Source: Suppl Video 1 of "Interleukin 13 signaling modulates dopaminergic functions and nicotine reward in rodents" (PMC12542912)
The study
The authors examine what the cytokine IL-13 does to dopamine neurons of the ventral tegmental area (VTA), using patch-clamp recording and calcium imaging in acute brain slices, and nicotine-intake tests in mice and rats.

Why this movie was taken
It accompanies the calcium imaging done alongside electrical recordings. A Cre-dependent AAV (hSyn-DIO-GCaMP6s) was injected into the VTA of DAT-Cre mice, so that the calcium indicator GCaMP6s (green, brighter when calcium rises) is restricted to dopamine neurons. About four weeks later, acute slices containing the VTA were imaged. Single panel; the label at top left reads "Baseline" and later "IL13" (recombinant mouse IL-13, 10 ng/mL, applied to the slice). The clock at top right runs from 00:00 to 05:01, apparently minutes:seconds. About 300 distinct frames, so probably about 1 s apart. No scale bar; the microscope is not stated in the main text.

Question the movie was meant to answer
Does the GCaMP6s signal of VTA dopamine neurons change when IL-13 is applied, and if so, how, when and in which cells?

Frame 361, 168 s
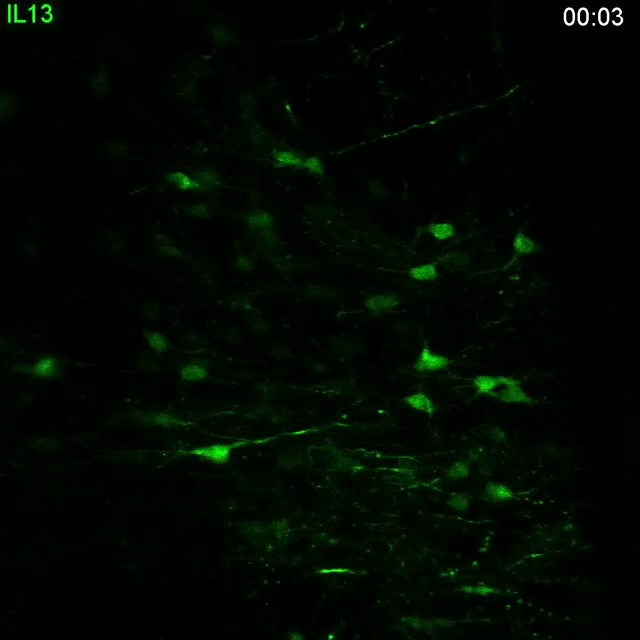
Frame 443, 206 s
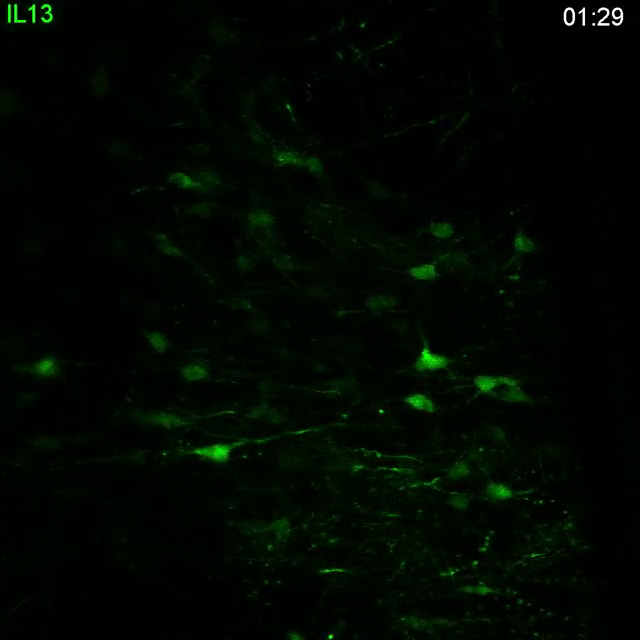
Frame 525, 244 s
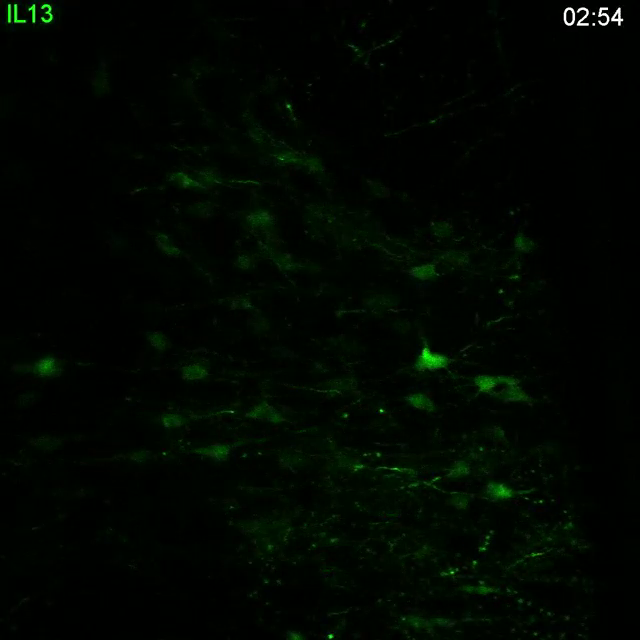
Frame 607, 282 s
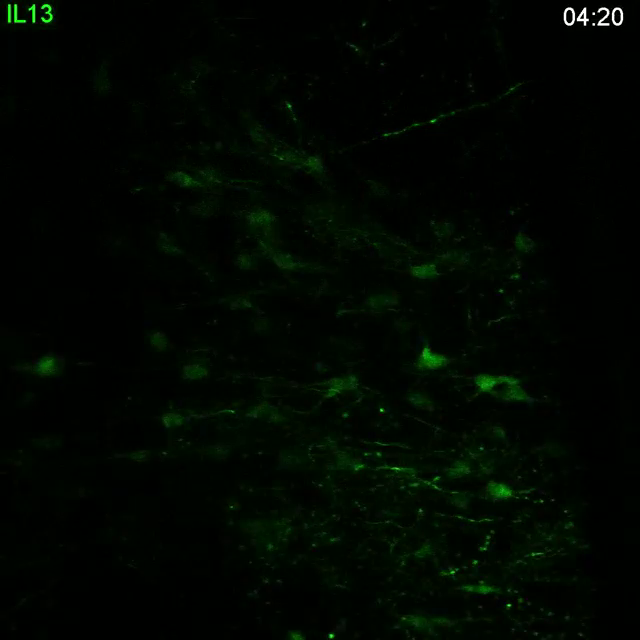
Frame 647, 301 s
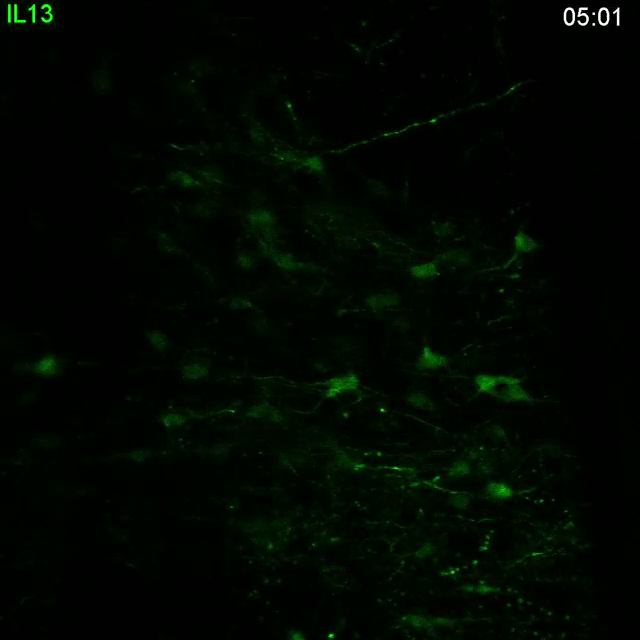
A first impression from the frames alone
Calcium returns first in the distal process, then in its proximal stretch and soma. Seen: the process is faint until about 03:00, when its distal length brightens abruptly and stays raised with a fairly sharp inner end. The stretch toward the touching pair stays dark for over a minute. It fills between about 04:20 and 04:43, and the nearer soma brightens modestly with it. At baseline the same two stretches also peaked separately (near 03:20 and 04:00), so the boundary appears to outlast the gap. Inference: one dopaminergic process may contain two calcium compartments, with a long-lasting distal plateau preceding recovery near the soma. This is the reverse of simple soma-driven back-propagation. Local NMDA-receptor or L-type channel entry, or store release, could sustain it. Two overlapping processes from different cells, or a tilted process partly entering focus, remain possible.

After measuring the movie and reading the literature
Two halves of one apparent fibre brighten separately
What looks like one long thread from a dopamine neuron is two end-to-end stretches whose calcium mostly rises and falls separately, before as well as after IL-13, perhaps because they belong to two different cells, which the movie cannot settle.

Whether this fibre is one neurite cannot be tested here: there is no z-stack or single-cell fill. Everything below concerns one fibre in one slice.

A beaded process seems to run from a touching pair of dopamine cell bodies across the field. The first reader saw its outer part brighten under IL-13 before its inner part and proposed one dendrite with two calcium compartments.

What was seen holds. A kymograph shows two blocks meeting at a fixed point. The outer block rises along its whole length at frame 532 (about 03:01), with no detectable rise on the inner side and an edge about 4-6 pixels wide. The inner block steps up at frame 625 (about 04:38). Lateral drift and video refresh do not explain these steps.

Three details change. The nearer soma starts to rise at about 04:00, before the inner stretch. The outer signal is not a plateau but fluctuates. At baseline 03:20 both stretches peaked together.

The separation predates the drug. Across both epochs, 7 of 9 steep outer rises had no clear inner rise and 3 of 5 inner rises had no outer rise. Each stretch is coherent within itself, even across the outer stretch's dim middle (r 0.95-0.97), so weak signal alone does not create the border.

Some measurements cut the other way. The two largest inner rises came with outer rises. The near-zero correlation between stretches lies inside a wide null range. The gap is no dimmer than parts of the outer stretch. The stretches are collinear, and no second soma was found.

On balance two neurites from different cells lying end to end is the better inference (about 0.62), because a signal filling roughly 190 um one way (scale) would otherwise have to stop within a few micrometres the other way. Nigral dopamine neurons conduct spikes through the whole arbor (PMC12039477), though this is VTA. One neurite divided at a branch point, known in cortical cells (PMC8979587), remains at about 0.25. Channel or receptor mechanisms are untested, and nothing ties the pattern to IL-13.

Suppl Video 2 holds one weak, unresolved candidate.

The paper reports mean cell intensity, apparently with stills of this field in Supp Fig 2A; the passages and figures opened do not analyse the process. Searches found no match. The practical point is modest: a fibre traced by eye in a dense GCaMP slice need not be one functional unit.

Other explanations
1. One process with two calcium compartments at a branch point or axon/dendrite transition (about 0.25). For: collinear, continuous-looking, and the two largest proximal rises came with distal rises, as if strong events cross. Against: 7 of 9 distal rises stay out of the proximal stretch, with a hard edge. The distal-to-soma causal order is untested: soma onset falls about 55 frames after the distal step; the best baseline lag (r 0.39) has the proximal leading and sits at the edge of its null.
2. Focus or tilt change (about 0.06). Against: abrupt all-length rises, no matching outside change, border tied to a bead. Axial drift between epochs is unmeasured, and tilt may set where each neurite ends.
3. Compression, display or splicing (about 0.03). Against: steps confined to one fibre over 2-4 kept frames; the frame-601 refresh fits neither.
4. IL-13-specific recovery as cause of the two-part pattern (about 0.04). Against: the pattern is present at baseline. No vehicle control in the two movies.

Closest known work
Nearest opened: PMC8979587 (passages). In cortical layer 2/3 cells, spike-evoked calcium influx fails in some branches and attenuates at branch points. Same: adjacent dendritic regions with different calcium. Differs: evoked events, a known single cell, sister branches. Left as new: only a spontaneous, minutes-long, two-part signal along one apparent VTA dopamine fibre, with single-cell identity unproven.
PMC12039477 (passages): rat nigral DA spikes back-propagate faithfully through the arbor; nigral, not VTA.
PMC4900803 (passages): evoked DA spine and shaft calcium, at spine scale.
PMC8640462 (passages): VTA DA neurons average about 5 mm of dendrite, so crossing neurites are plausible (inference).
PMC4697664 (abstract opening only): SNc model. No match in the nine searches made.

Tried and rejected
- Lateral drift: under 1 px within the IL-13 epoch. Axial drift: not measurable.
- Global brightness or codec jump at the distal step: none outside the fibre.
- Travelling wave: no clear gradient at about 2 s sampling.
- Distal-leads-proximal lag: not supported.
- Dim gap as a sign of a break: rejected, equally dim stretches occur inside the distal part.
- Zero-lag correlation as proof of independence: rejected, null range too wide.
- Seed search for a distal parent soma: none in plane.
- Comparison dendrites: movie 1 dendrite unusable (saturated, then faint); movie 2 dendrite under nicotine mostly coherent (adjacent r 0.65-0.97, one end pair 0.45).
- Ownership of the movie 2 outer stretch: ambiguous.

